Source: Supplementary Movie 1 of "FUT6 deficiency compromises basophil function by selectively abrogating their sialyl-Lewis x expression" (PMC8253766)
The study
The authors measure sialyl-Lewis x (CD15s), a sugar on the surface of leukocytes, on human blood basophils by flow cytometry. They sort donors by staining pattern: CD15s low (little or none), CD15s bimodal (two separate peaks, low and high) and CD15s high. They then look for the cause of this variation and for its effects.

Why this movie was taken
It is a functional test of cells from the three donor types. Basophils isolated by negative selection were drawn through a microchannel coated with E-selectin, at about 2 dyne/cm², with calcium added. Three panels, left to right: CD15s low, CD15s bimodal, CD15s high. Basophils appear as white dots; no fluorescent marker is described. The methods state phase-contrast imaging at ×20, one image every 0.5 s for 30 s. The printed clock runs from 0:00:00;00 to 0:00:05;27 and may be playback time. No scale bar; flow direction is not stated.

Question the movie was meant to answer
How do basophils from the three donor types behave as they pass over an E-selectin-coated surface, and do they differ?

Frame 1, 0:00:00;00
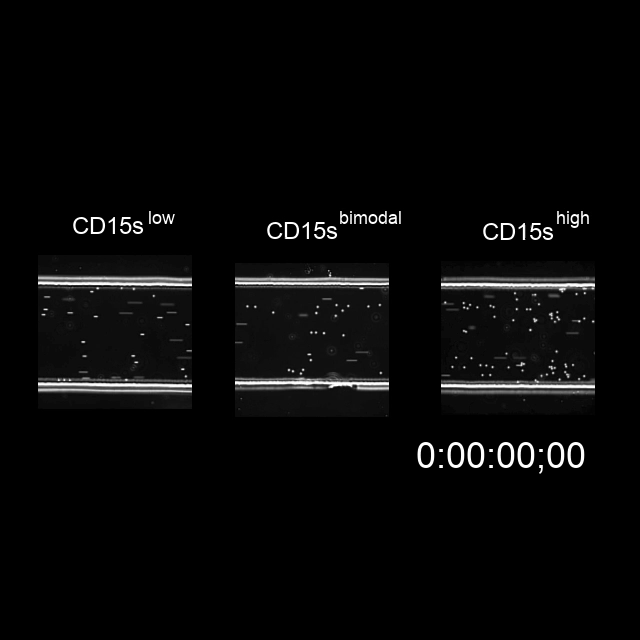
Basophils leave the blood by first tethering to inflamed endothelium, where E-selectin on the vessel wall catches sialyl-Lewis x carried on leukocyte glycoproteins and glycolipids. Single calcium-dependent E-selectin bonds last about seconds when unloaded and less under force (PMC4694797), so flow pushes a captured cell into slow rolling, which gives it time to receive signals for firm arrest. Here a coated channel replaces the vessel, isolating this first step and asking whether a donor's CD15s level sets how well the basophils are held against shear.

Capture already seems to differ between donors. In the CD15s-high channel many basophils are compact, round dots, some in small clusters, so they moved little during the exposure and are probably tethered or rolling slowly. The bimodal channel holds fewer such cells. In the CD15s-low channel most basophils are drawn out into short dashes, suggesting that they travel along near the surface with little or no braking. Long, faint streaks in all three channels are probably unattached cells carried in faster flow away from the wall.

One frame cannot separate rolling from firm arrest, and the number of cells also depends on how many were loaded and how long they had been accumulating.

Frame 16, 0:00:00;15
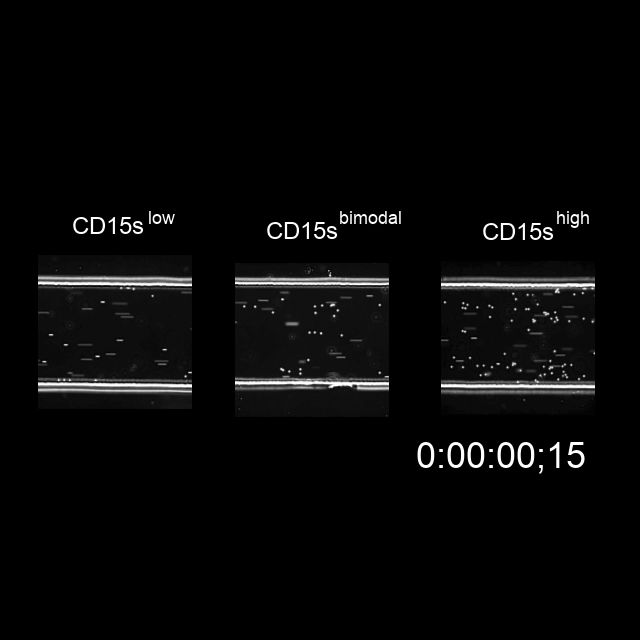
Basophils from the CD15s-high donor are rolling, very slowly, while unattached cells streak past them. If the clock is compressed playback of the 30 s recording, this interval is about 2.5 s, and in it the typical attached cell creeps about half a cell width along the flow axis, in every part of the channel. A three-lobed cluster in the lower part goes farther, almost three cell widths, mostly in two steps. Many sialyl-Lewis x contacts probably share the load, so that others hold as single bonds break.

CD15s-low basophils show little such retention. The short-dash cells are replaced by others at new positions, with only a few cells beside the channel edges staying put, which fits passage near the surface with few or very brief bonds.

In the bimodal channel, a smaller set stays attached and rolls at least as far as the CD15s-high cells, one lower cell by about two cell widths. Two single cells on the upper side disappear within the first 1.5 s or so, probably by losing their last bonds. The held cells may be the high-CD15s fraction, but no label shows that.

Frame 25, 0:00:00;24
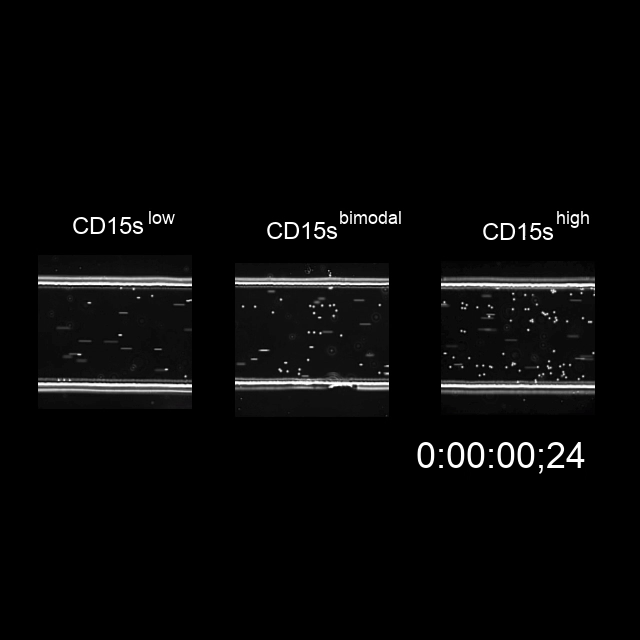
In the CD15s-high channel, attachment outlasts another interval, about 1.5 s if the clock is compressed playback, or roughly 4 s in total. Most attached basophils creep only about a quarter of a cell width, and the lower cluster, after its earlier advance, rests completely while unattached cells sweep past. Individual bonds probably break and re-form without releasing the cell. The passing cells need not have failed to bind: many probably travel too far above the E-selectin to touch it.

Basophils from the bimodal donor that are attached behave in the same way. A row of three in mid-channel creeps by less than a quarter of a cell width. In the group nearer the upper edge, cells that had been touching separate as they roll unequally, and a new compact cell appears beside a held one and remains, probably a fresh tether.

CD15s-low basophils still turn over almost completely, with only a few retained along the edges. Those few may be slowed by weaker shear there or by non-specific sticking, and are poor evidence of selectin binding.

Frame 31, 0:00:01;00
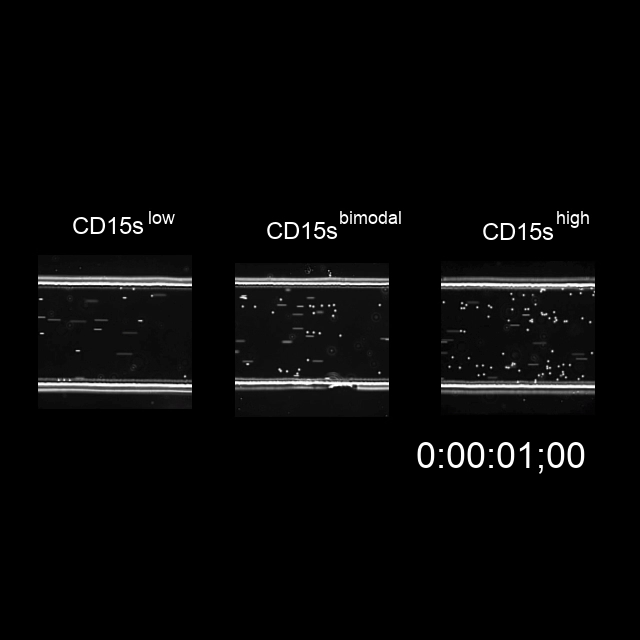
Basophils from the CD15s-high donor remain attached, and the lower cluster still rests. The scene renews only every third clock count, which fits the stated 0.5 s imaging and supports reading this interval as about 1 s. The median shift is only a sixth of a cell width, close to what can be resolved, and it is shared by cells across the channel rather than confined to one edge.

CD15s-low basophils are almost all replaced from one recorded image to the next, apart from the few along the edges. Short dashes that can be matched between images travel roughly 20 to 30 cell widths downstream in 0.5 s, so a free cell near the wall crosses the field in about a second. That is several hundred micrometres per second for cells about 10 µm wide, as expected for unbraked transport at 2 dyne/cm². This turnover rules out lasting retention of most cells, though not tethers much shorter than 0.5 s.

In the bimodal channel, the mid-channel row of three stays attached with creep of less than half a cell width as other cells sweep by, much like the CD15s-high cells.

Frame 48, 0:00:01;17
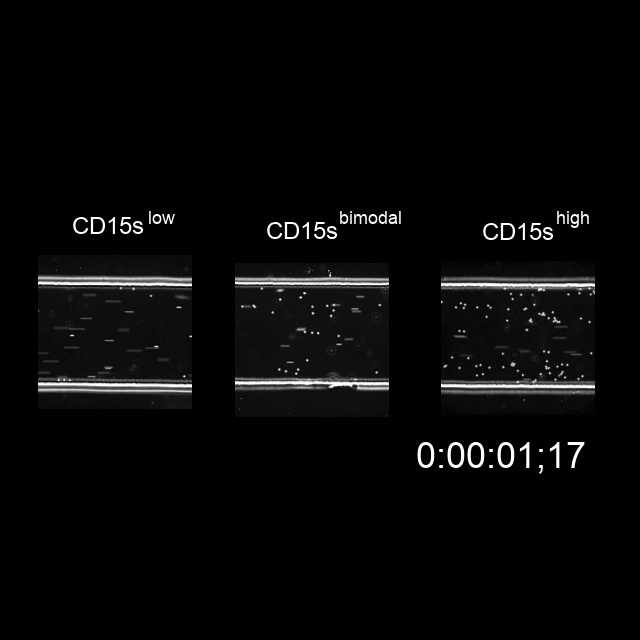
CD15s-high basophils now show convincing slow rolling across the whole channel. Over about 2.5 s, if the clock is compressed playback, most creep a quarter to half a cell width in the same direction, in mid-channel as well as near both edges. The channel walls and debris do not move and one attached cell on the upper side has stayed fixed, so this is not image drift. For cells about 10 µm wide the speed is one to two micrometres per second, some hundreds of times slower than the free cells. Bonds probably release at the trailing edge while new ones form ahead. The lower cluster rests throughout and in the last image gains a fourth lobe, probably a passing cell that stuck to it.

The bimodal donor's attached basophils roll too: the front cell of the mid-channel three moves about one cell width and the other two half as far, so the row spreads. Two upper-row cells that had held for about 4 s disappear, probably when too few bonds carried the load.

CD15s-low basophils still turn over except for the few near the edges, with no build-up of attached cells.

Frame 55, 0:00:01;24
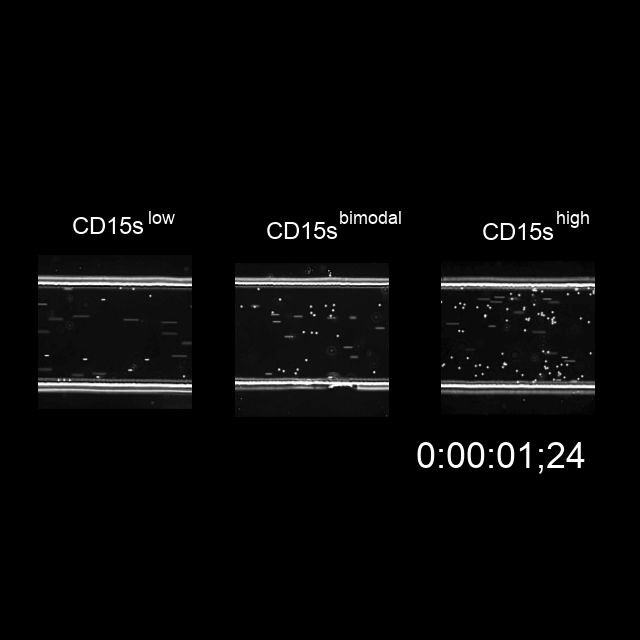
Rolling in the CD15s-high channel now looks jerky rather than smooth. In the lower part of the channel, the small cluster that has just gained a cell jumps about two cell widths downstream between two successive images, slides half a width more, then holds. Single basophils around it shift by less than half a cell width, which argues against drift. The slow average speed therefore hides steps and pauses. Probably the load-bearing bonds fail together, flow carries the group forward, and new sialyl-Lewis x contacts catch it; in neutrophils rolling on P-selectin, the break of a single tether likewise lets the cell jump forward (PMC4928115). The added cell may have raised the drag on the cluster. Its outline changes because the jump carries it against a single attached cell that lay just ahead.

In the bimodal channel, the mid-channel three and the group above them hold or creep by up to half a cell width, and one cell farther upstream near the lower edge creeps most of a cell width.

CD15s-low basophils still pass without accumulating, so contact with the surface alone is not holding most of them.

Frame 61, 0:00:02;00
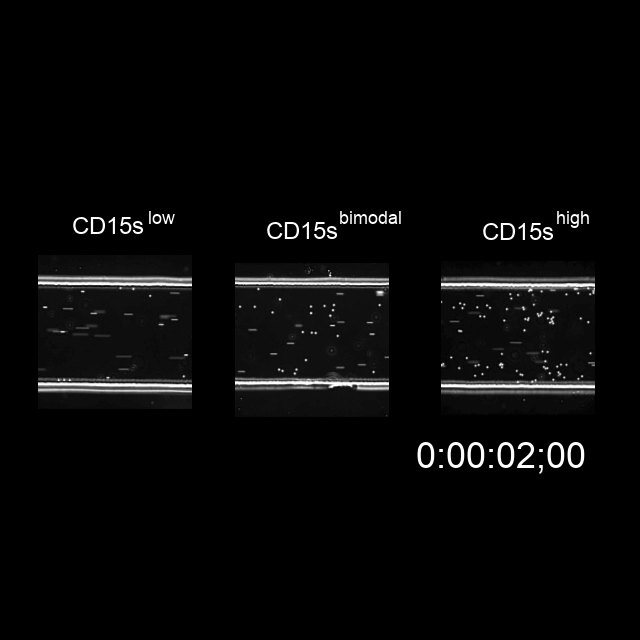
CD15s-high basophils keep rolling in steps, and cells that lie close together step by different amounts. In the lower part of the channel, the cluster advances about one more cell width in one image, then holds through the next, roughly 0.5 s later. The single basophil it ran into earlier barely moves, so the cluster is sliding past a cell that is held more firmly, and the two now touch as one larger group. Most other neighbours also stay within a quarter of a cell width, so flow at the wall is not moving them all together. The number of load-bearing bonds under each cell at that moment probably decides which cell slips, and rebinding decides how far it goes.

The bimodal donor's mid-channel three, the group above them and most of the lower group stay attached while cells around them turn over. CD15s-low basophils are again replaced in each new image, apart from the few at the edges, so attached cells still do not accumulate.

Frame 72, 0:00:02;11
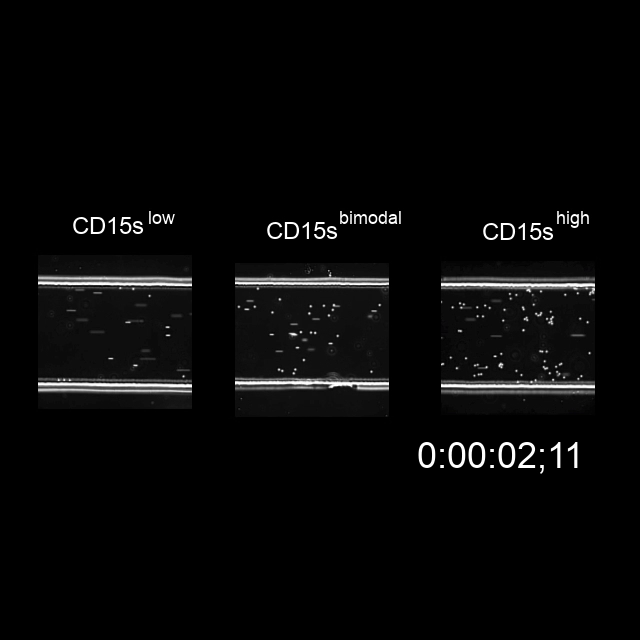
Attachment in the CD15s-high channel is in a pause phase: the small cluster that had been stepping keeps its place through about 1.5 s if the clock is compressed playback, and most basophils around it creep by only a fifth to a third of a cell width. Rolling therefore includes rests long enough for selectin bonds to turn over, probably because rebinding keeps pace with bond loss. Between mid-channel and the lower edge, a compact or slightly drawn-out cell is seen in one recorded image only. This could be a tether that failed early or simply slow passage near the wall.

In the bimodal channel, no attached cell is lost. Compact cells that vanish from the upper side were each present in a single image, so they were passing, and the mid-channel three and the lower group stay.

CD15s-low basophils still mostly turn over. However, one compact cell sits slightly inside the upper edge and has crept downstream by a little over a cell width since the start. Slow creep with the flow is what selectin rolling would look like, so at least one cell from this donor may be rolling.

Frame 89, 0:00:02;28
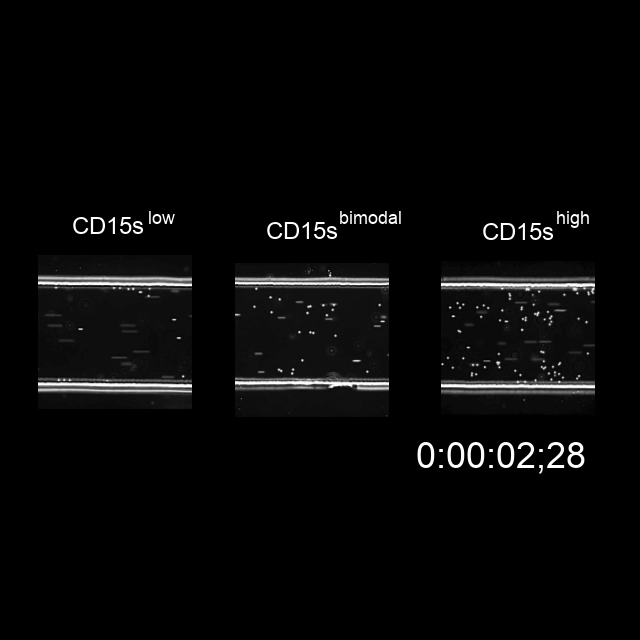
Rolling continues across the CD15s-high channel, with cells near the edges and farther in alike creeping about half a cell width over roughly 3 s if the clock is compressed playback. The lower cluster stays put for most of the interval, while another cell touches it for about a second and goes again. It then advances most of a cell width in the last second and starts to leave behind the single cell it had been touching. Rests can thus last several seconds, probably because rebinding to E-selectin nearly balances bond loss until a chance shortage lets the cell slip.

In the bimodal channel, the middle cell of the row rests while the one behind closes up on it, and one upper cell rolls out of view downstream. A compact cell newly seen on the upper side lies far downstream of a similar cell one image earlier, so it is probably passing.

CD15s-low basophils mostly turn over, but the upper edge gains two cells: one stops and stays fixed, and another arrives moving and is braked to a slow creep. Some capture, specific or not, is therefore possible in this donor.

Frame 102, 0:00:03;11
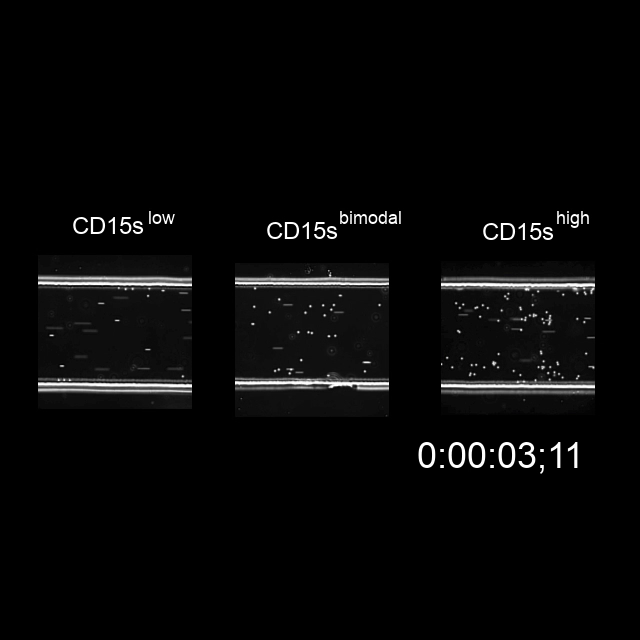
CD15s-high basophils again roll by step and rest. Over about 2 s if the clock is compressed playback, the lower cluster moves more than a cell width in the first image step, then stays nearly still. The single cell it had caught hardly moves and now trails behind it, so the cluster has rolled past a neighbour on the same surface. Other attached cells creep about a third of a cell width. Bond loss and rebinding probably balance again once the cluster has slipped.

In mid-channel and above it, two compact cells sit at the upstream end of streaks running downstream. They have kept their places and brightness, so free cells passing beside them are likelier than release.

The bimodal donor's mid-channel three creep between a third and most of a cell width. A compact cell beside the single attached cell upstream of them follows a similar one much farther upstream in the previous image, so it is probably passing.

Among CD15s-low basophils, one cell along the upper edge rolls about a cell width while two beside it stay fixed, perhaps non-specifically. Elsewhere, turnover continues.

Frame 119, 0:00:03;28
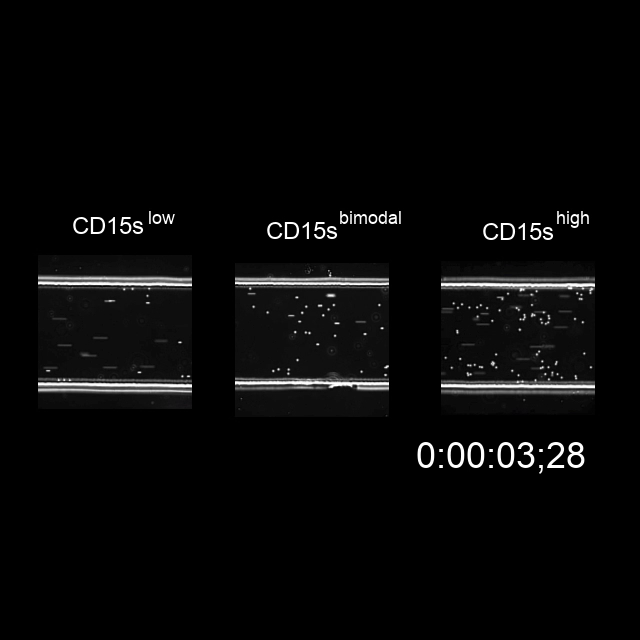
CD15s-high basophils keep rolling unevenly. Over about 3 s if the clock is compressed playback, most creep about half a cell width, while the lower cluster and the single cell trailing it move less. Just downstream, two cells are newly caught against basophils already attached: one joins the end of a short row, and another pairs with a single cell, and both are still there after about 2 s. Held cells may slow a passing cell enough for its own sialyl-Lewis x to engage, or the two cells may bind each other; the movie cannot say which. A touching pair nearer mid-channel advances slightly and tilts as one member moves ahead, probably because its two cells lose bonds at different times.

Both compact cells seen earlier beside streaks are still attached, so the streaks were passing cells.

The bimodal donor's mid-channel row rolls most of a cell width and its lower group keeps pace. The compact cell beside the attached one upstream of the row is far downstream in the next image, so it never stopped.

CD15s-low basophils still fail to accumulate; the same few stay beside the edges.

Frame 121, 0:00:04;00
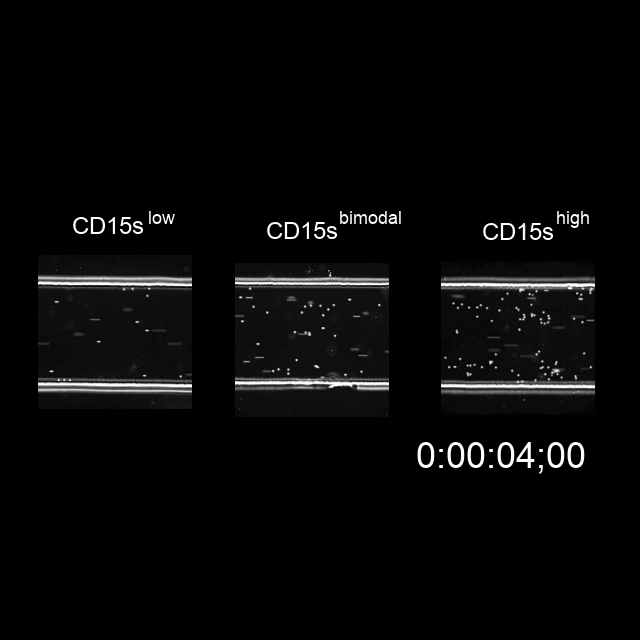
CD15s-high basophils continue to hold through one new image, about 0.5 s if the clock is compressed playback, while the lower cluster slips again after its near-pause. It shifts by less than a cell width while a single cell beside it stays nearly fixed, and its four-lobed outline becomes smaller, as it would if it tilted. The cell recently caught against a single basophil downstream is gone after about 2.5 s, so brief holding occurs in this donor as well.

Near the lower edge, a bright, smeared group now overlies attached basophils. It is probably an aggregate passing or colliding with held cells, and its capture is not shown. Two compact cells newly seen downstream of the cluster may be fresh tethers, equally unproven.

The bimodal donor's attached cells all stay. The single compact cells that vanish had been seen in one image only, so they were passing; one doublet crosses some 20 cell widths between images. Among CD15s-low basophils, the cell just above the lower edge, almost still until now, slips about half a cell width, while the fixed row beside that edge and the cells at the upper edge remain.

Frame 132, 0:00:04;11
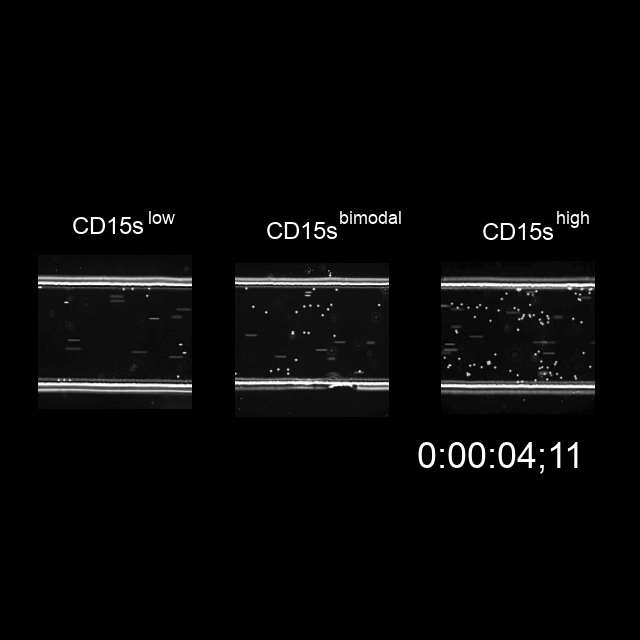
CD15s-high basophils stay attached even as aggregates sweep through them. The bright, smeared group is gone by the next recorded image, so it was passing rather than captured. The basophils it overlay mostly keep their places, and another diffuse group crosses the same area later. They may have passed just above the held cells, so this is not a clean test of bond strength.

The lower cluster creeps over half a cell width in small steps over roughly 1.5 s, if the clock is compressed playback, and its four-lobed outline returns, which fits tilting or pivoting on a changing set of E-selectin bonds. The cell that had been caught at the end of the short row downstream is lost after about 3 s.

In the bimodal channel, the mid-channel row, upper row and lower group all persist, creeping by up to most of a cell width, and a cell new to the upper row stays. Cells that vanish around them were in transit.

CD15s-low basophils still do not accumulate, but the cell just above the lower edge keeps going, about one cell width in this interval, so it is now rolling.

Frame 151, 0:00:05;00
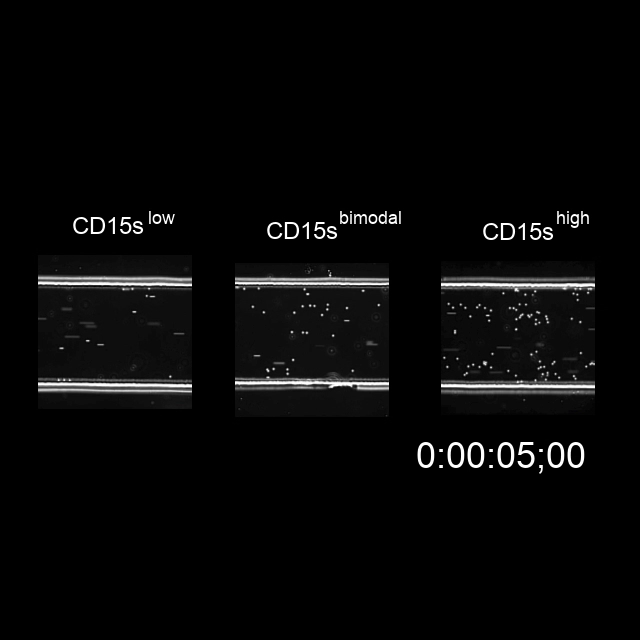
CD15s-high basophils again rest and then slip. Over about 3.5 s if the clock is compressed playback, the lower cluster stays nearly still for most of the interval, then advances almost a cell width in the last image step. A typical attached cell creeps a similar distance in smaller increments, so neighbours again lose and regain E-selectin bonds on their own schedules. A three-lobed group near the lower edge becomes two-lobed between successive images and stays so, which fits loss of one cell. Compact cells also enter from upstream and creep the same way, so rolling from upstream, not only fresh capture here, can supply this field.

In the bimodal channel, two cells near the lower edge roll one and a half to over two cell widths while a pair between them stays almost fixed, and the mid-channel row moves about half a width. Several single cells newly stopped on the upper side are still there about 2.5 s later, so capture continues.

CD15s-low basophils still turn over without accumulating. The exception is the cell just above the lower edge, which rolls over two cell widths, faster than most CD15s-high cells.

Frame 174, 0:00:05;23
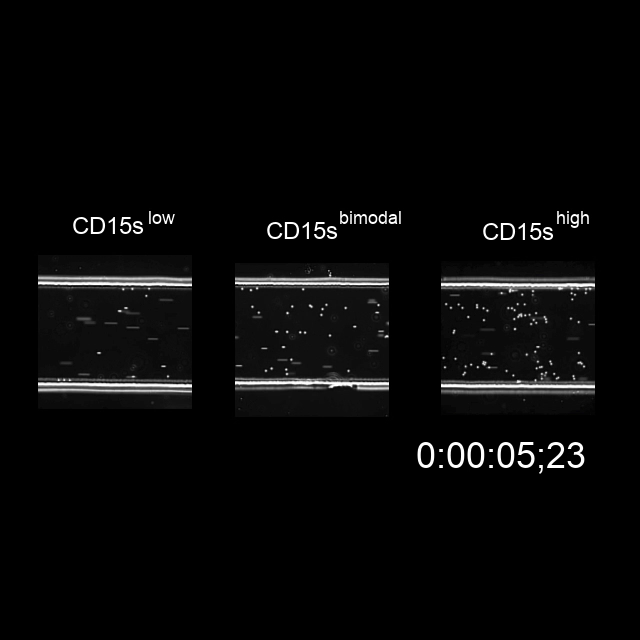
CD15s-high basophils show both sides of the rolling balance at once. Over about 3.5 s if the clock is compressed playback, the much-followed lower cluster almost stays in place, while attached cells elsewhere, including those farther in, creep about two thirds of a cell width. A small group that has arrived from upstream advances several cell widths, runs into a single cell ahead, changes shape and then stops, probably once enough sialyl-Lewis x contacts re-form to balance the drag. Groups can thus move much faster than their neighbours and then rest.

The bimodal donor's mid-channel row continues its slow roll: its front cell moves about one and a half cell widths, the middle one almost one and the last just over half. Part of the lower group creeps again beside a nearly fixed pair.

CD15s-low basophils end much as they began, turning over with only a few retained near the edges, of which one keeps rolling. Retention thus follows the donors' CD15s ranking, but without an E-selectin block or calcium removal, the movie cannot show that CD15s causes it.

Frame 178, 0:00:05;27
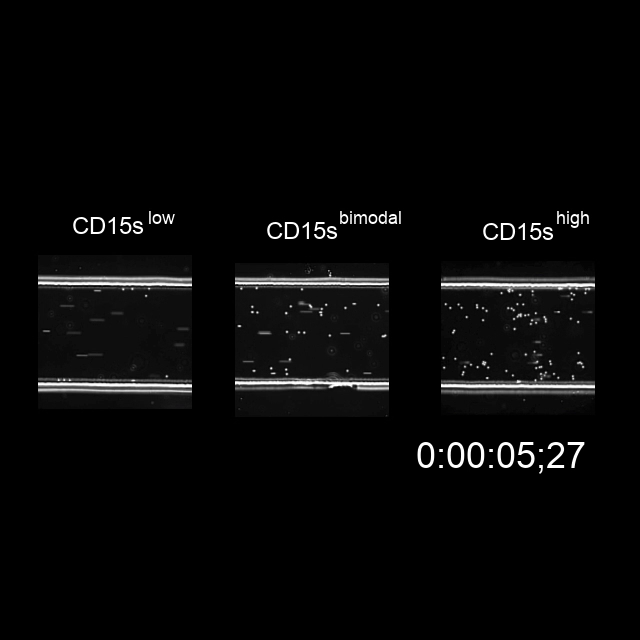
CD15s-high basophils end in a holding phase. Across two new recorded images, about 1 s if the clock is compressed playback, the much-followed lower cluster, the single cells around it and nearly all cells farther in keep their places to within about a sixth of a cell width, so rebinding to E-selectin is probably matching bond loss. One held cell is overlain by a faint streak in successive images and is still there once the streak has gone, so a free cell passing nearby, rather than its own release, explains the streak. A slightly drawn-out cell nearby appears in one image and is gone in the next, which fits a brief tether or slow passage near the wall.

The bimodal donor's mid-channel row persists with slight creep. A compact cell just ahead of it is seen in one image only, so it was probably passing. Compact cells newly seen on the upper side are too recent to count as captured.

CD15s-low basophils again pass as streaks or short dashes. The row along the lower edge and the cells at the upper edge stay fixed, while the cell just above the lower edge rolls on by less than half a cell width.

